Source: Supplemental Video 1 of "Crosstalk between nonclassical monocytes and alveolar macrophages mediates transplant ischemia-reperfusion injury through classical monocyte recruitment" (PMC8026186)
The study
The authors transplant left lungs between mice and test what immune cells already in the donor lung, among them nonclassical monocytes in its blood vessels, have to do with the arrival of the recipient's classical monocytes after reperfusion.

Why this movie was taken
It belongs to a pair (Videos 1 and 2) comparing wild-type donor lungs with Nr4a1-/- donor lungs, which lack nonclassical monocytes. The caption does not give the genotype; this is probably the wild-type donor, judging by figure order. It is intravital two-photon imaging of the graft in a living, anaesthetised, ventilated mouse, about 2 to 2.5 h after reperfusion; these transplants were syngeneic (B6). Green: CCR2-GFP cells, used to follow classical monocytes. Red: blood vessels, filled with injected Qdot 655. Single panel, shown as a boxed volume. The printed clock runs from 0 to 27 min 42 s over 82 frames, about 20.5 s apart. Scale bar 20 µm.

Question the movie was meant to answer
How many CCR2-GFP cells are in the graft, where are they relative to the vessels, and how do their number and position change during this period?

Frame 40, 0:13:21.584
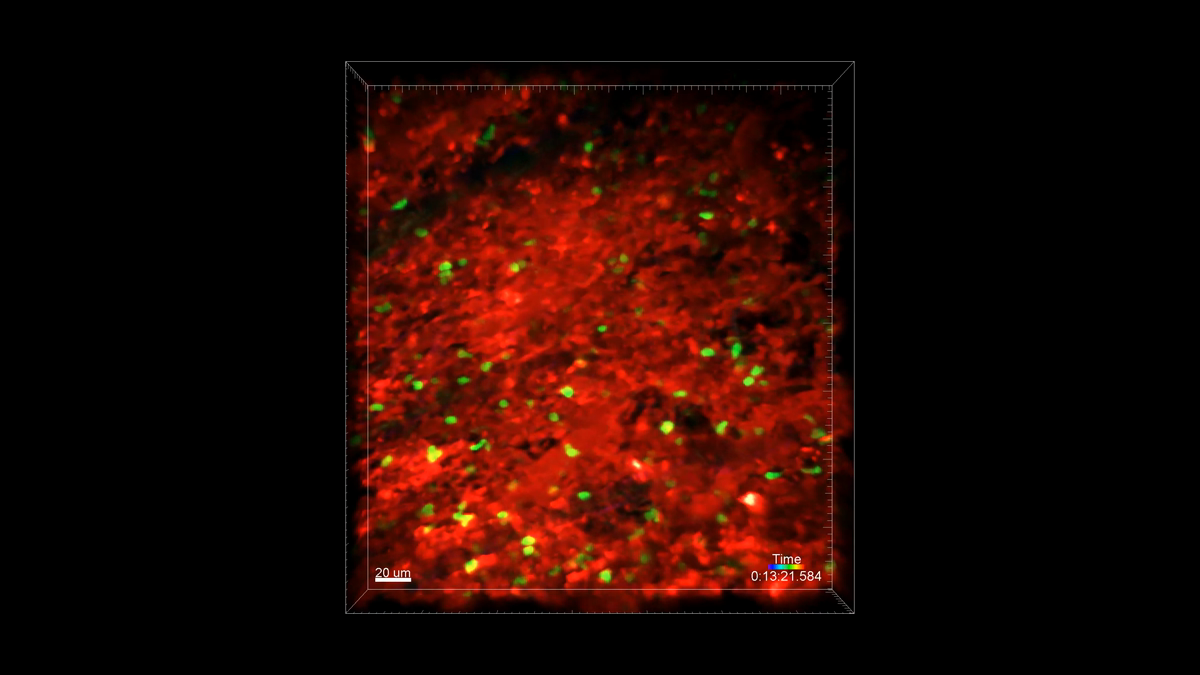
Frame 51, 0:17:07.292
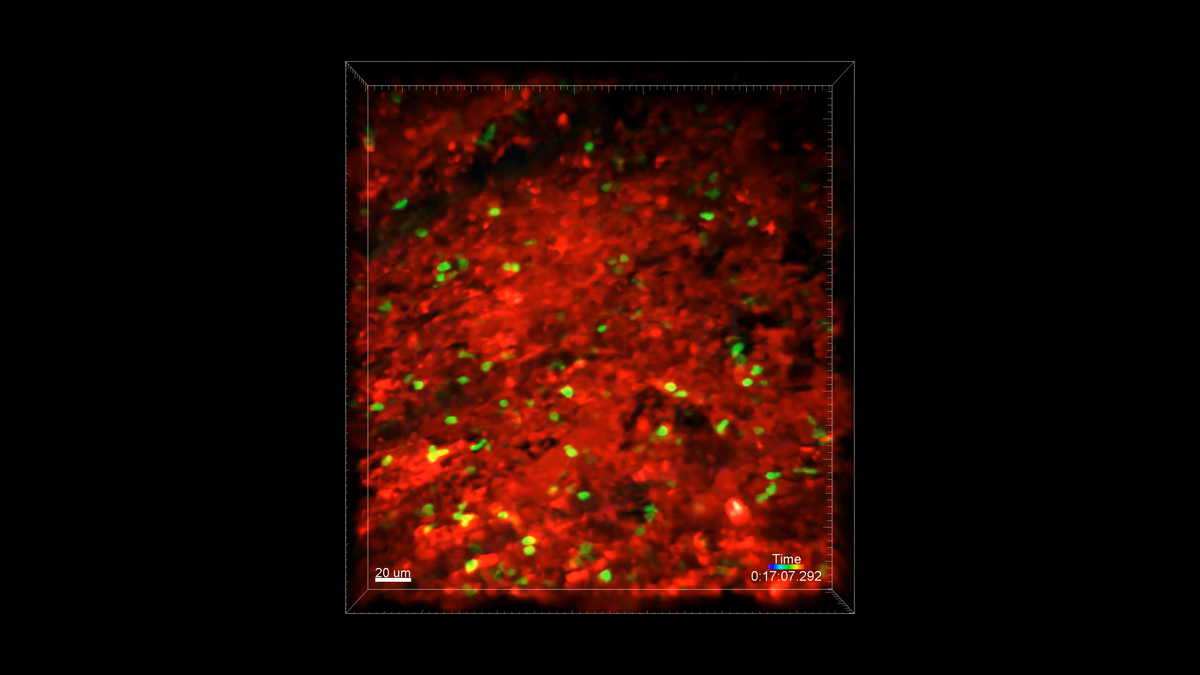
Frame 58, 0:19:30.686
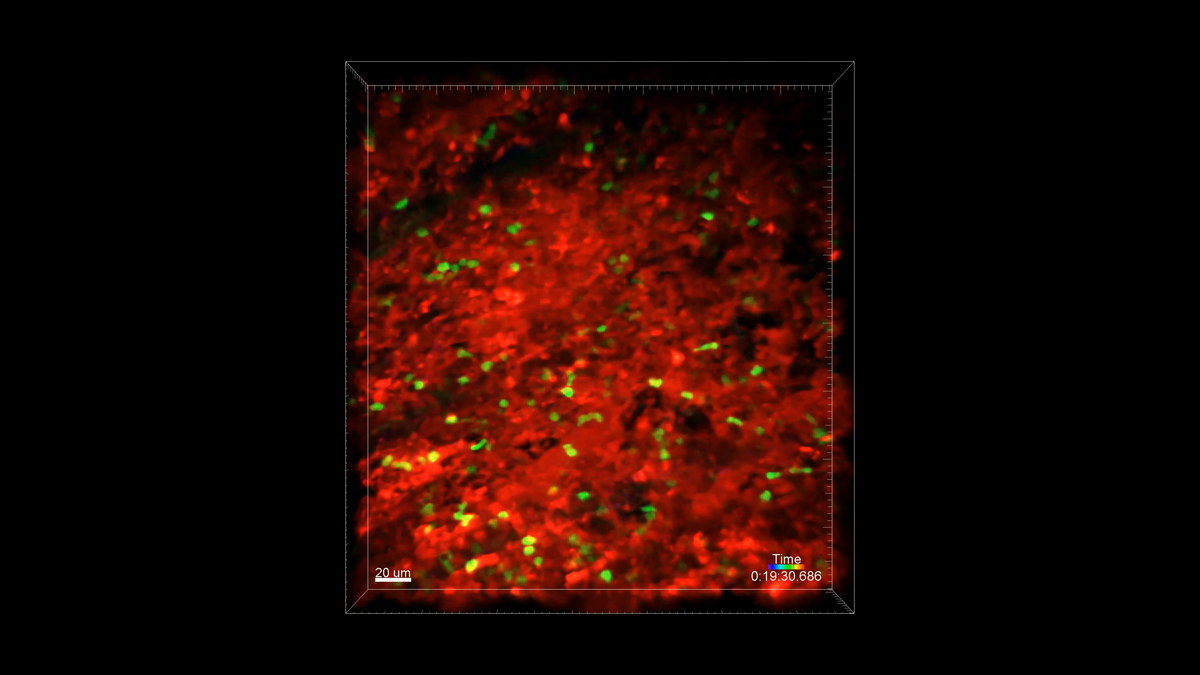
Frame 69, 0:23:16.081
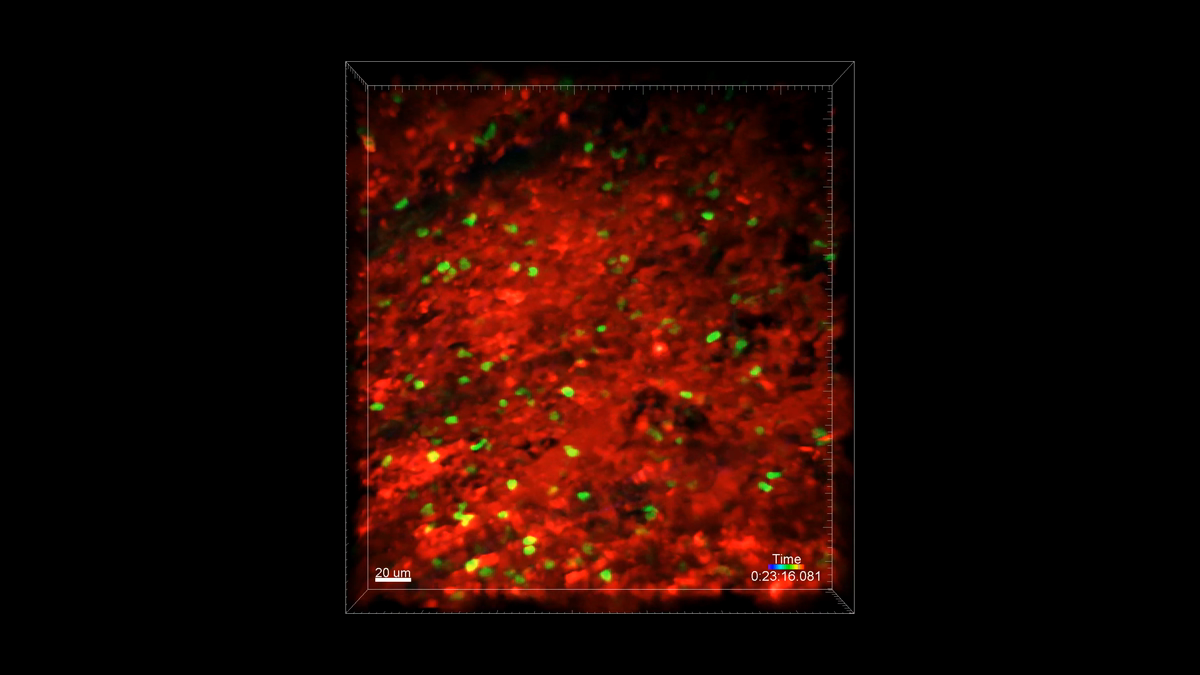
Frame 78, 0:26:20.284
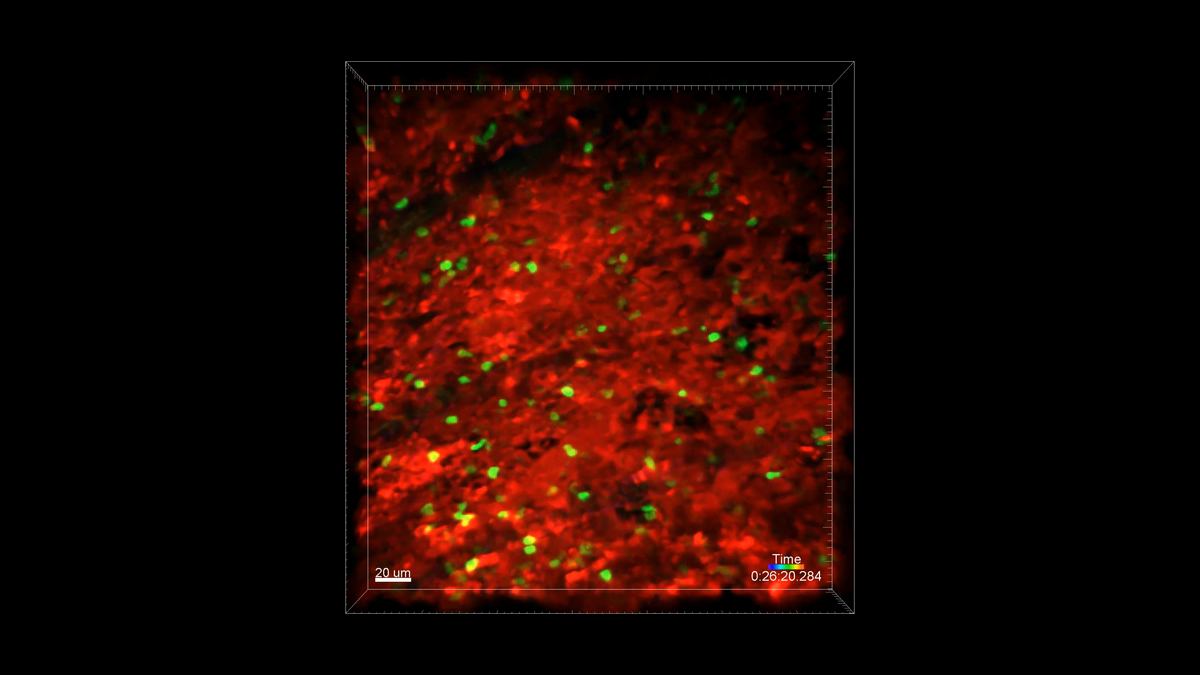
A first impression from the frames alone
Several long-held monocytes around two neighbouring gaps are released or deformed within the same 40 s. Seen: between 18:49 and 19:30 the upper-gap cell goes, the lower member of the nearby pair goes while its partner stays, the large cell at the middle gap's edge draws out into a beaded form, and the cell across that gap thins and shifts before it is gone by 20:32. Some of these had been held for many minutes. The notes report a general rise in mobility. The added point is that several releases are clustered around the same gaps, while many cells elsewhere hold. Inference: a shared local cause is more likely than independent detachments, for example a change in alveolar inflation, capillary pressure or opening of an upstream segment. The surviving pair partner shows that the trigger is not sufficient for every cell.

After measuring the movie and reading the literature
Four neighbouring monocytes shift within forty seconds
In one film of a freshly transplanted mouse lung, four neighbouring green cells that had sat still for minutes moved or changed shape within about 40 seconds, three of them with new signal appearing close by, and the film cannot tell whether a shared local trigger or coincidence lies behind it.

What would decide the cause comes first: red-cell velocity, airway and arterial pressure were not recorded with this film, so no test of a shared trigger can be run. What can be tested is whether the changes occurred and whether they cluster beyond chance.

They occurred. All four named sites change in frames 56-58. The cell at the upper gap and one member of the nearby pair, both in place since the first frame, lose their signal in one step, while the pair's other member keeps its brightness. One step later the cell across the middle gap thins and pivots, and the body at that gap's left edge draws out or splits. The tissue moves by no more than 0.1 pixel and most neighbours keep their intensity. A slight rise in sharpness leaves room for a small focus change.

'Release' is too strong. As the upper-gap cell vanishes, an elongated, tailed cell appears about 14 µm away, stays and rounds up. New signal appears within about 20 µm in the same step for three of the four sites, and for 12 of 28 held-site losses in the movie against 10% at random times. Many losses are therefore probably short relocations, as expected of arrested monocytes beside alveolar capillaries. Identity and position inside a capillary are my inference.

Clustering is undecided. Seven of 28 losses fall in these three frames, and the four named cells are half of the eight losses in their area. Shuffling the observed times gives p<0.05 in one of ten definitions and none of eight hold lengths. Spreading times uniformly gives p<0.05 in two of four, one of ten and two of eight. A time-only test gives 0.008 with 15-frame holds but 0.70 with 8-frame holds. Some short-range pair tests are also low. Turnover in the area peaks then, at 3.1 times its mean, with a second peak soon after. Against a special event, this area loses held cells faster than the field throughout, losses lie nearer dye-free areas generally (a test that includes these cells), and the three cells with a visible new position go different ways.

The knockout movie has no such cluster but too few held cells to be a control. The paper's text, Figure 2 and Supplemental Figure 1 give density and extravasated fraction, not motility. The nearest opened paper describes arrest and shape change of lung monocytes at the capillary-alveolus interface in explants.

Verdict: changes confirmed, four of four; shared cause neither shown nor excluded, with coincidence in a restless patch somewhat likelier. One event, one animal.

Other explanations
1. Shared local mechanical or flow trigger (segment reopening, inflation step), about 30%. For: 4 of 4 named sites within two steps; turnover peak mainly in this area; slight sharpness rise from frame 57; some uniform-time p values below 0.05. Against: shift <=0.1 px, no clear step in red change or gap darkness, differing directions and held neighbours. No airway-pressure, arterial-pressure or red-cell velocity record: the deciding test cannot be run.

2. Cell-cell coupling or chemotaxis (including unlabelled neutrophils), about 8%. For: changes are sequential (two at 56->57, two at 57->58). Against: sites up to about 50 µm apart; neutrophils not labelled, so untested.

3. Local depth or focus change, about 5%. For: pair member dims with no new signal nearby, slight sharpness change, one neighbour at 0.72. Against: most nearby held cells keep 0.92-1.06.

4. Splice, encoding or display gain, about 2%. Whole-frame change at 56-58 is ordinary; the gain jump is at 78->79.

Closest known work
Nearest: PMC4521583 (opened in passages): explanted lung; monocyte-derived cells either patrol fast in large vessels or are slow with 64% arrest at the capillary-alveolus interface, elongated or amoeboid. Same: arrest, shape change and short moves beside alveoli. Differs: steady state, no blood flow, no timing of moves between neighbours in the passages read.
PMC12077900 (opened in passages): after kidney injury many CCR2+ monocytes in lung are slow or immobile, with neutrophil trains and reduced capillary flow. Same: arrested monocytes in the lung. Differs: remote injury; no synchronised release in the passages read.
PMC10940088 (opened in passages): same transplant imaging, about B cells; no monocyte move timing in the passages read.
PMC13419584 (opened in passages): neutrophil deformation in lung capillaries; different cell.
PMC5870457 (abstract opening only, not opened): donor monocytes in lung ischaemia-reperfusion.
Left as new: only the near-simultaneity of 4 neighbouring moves in one animal, which is not established as more than chance.

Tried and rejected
- Nearest-neighbour held tracks: missed two of the four known events by linking to neighbouring spots; its null was not used alone. Fixed-site loss detection finds all four. The synthetic-burst control was run on the track events, not on the fixed-site events.
- Field-wide burst: whole-field green change at steps 56, 57 and 59 is among the top five of 81, but block synchrony p 0.12-0.20 and losses outside the area p 0.41-0.99.
- Depth shift, drift, splice, gain; not supported, apart from the slight sharpness rise.
- Surge of arrivals by time reversal: none at 56-58.
- Single low p values (0.003 and 0.007; 0.0045 and 0.008) not taken as the result: they depend on hold length. At holds of 17-20 frames some of the four no longer qualify, so those definitions cannot test the cluster and their high p values are not evidence against it.
- My first draft said the rest of the field does not peak and that neighbours do not move. Too strong: outside losses reach their maximum of 4 at 57-59, and the cell above the gap at about (382, 660) also shifts slightly.

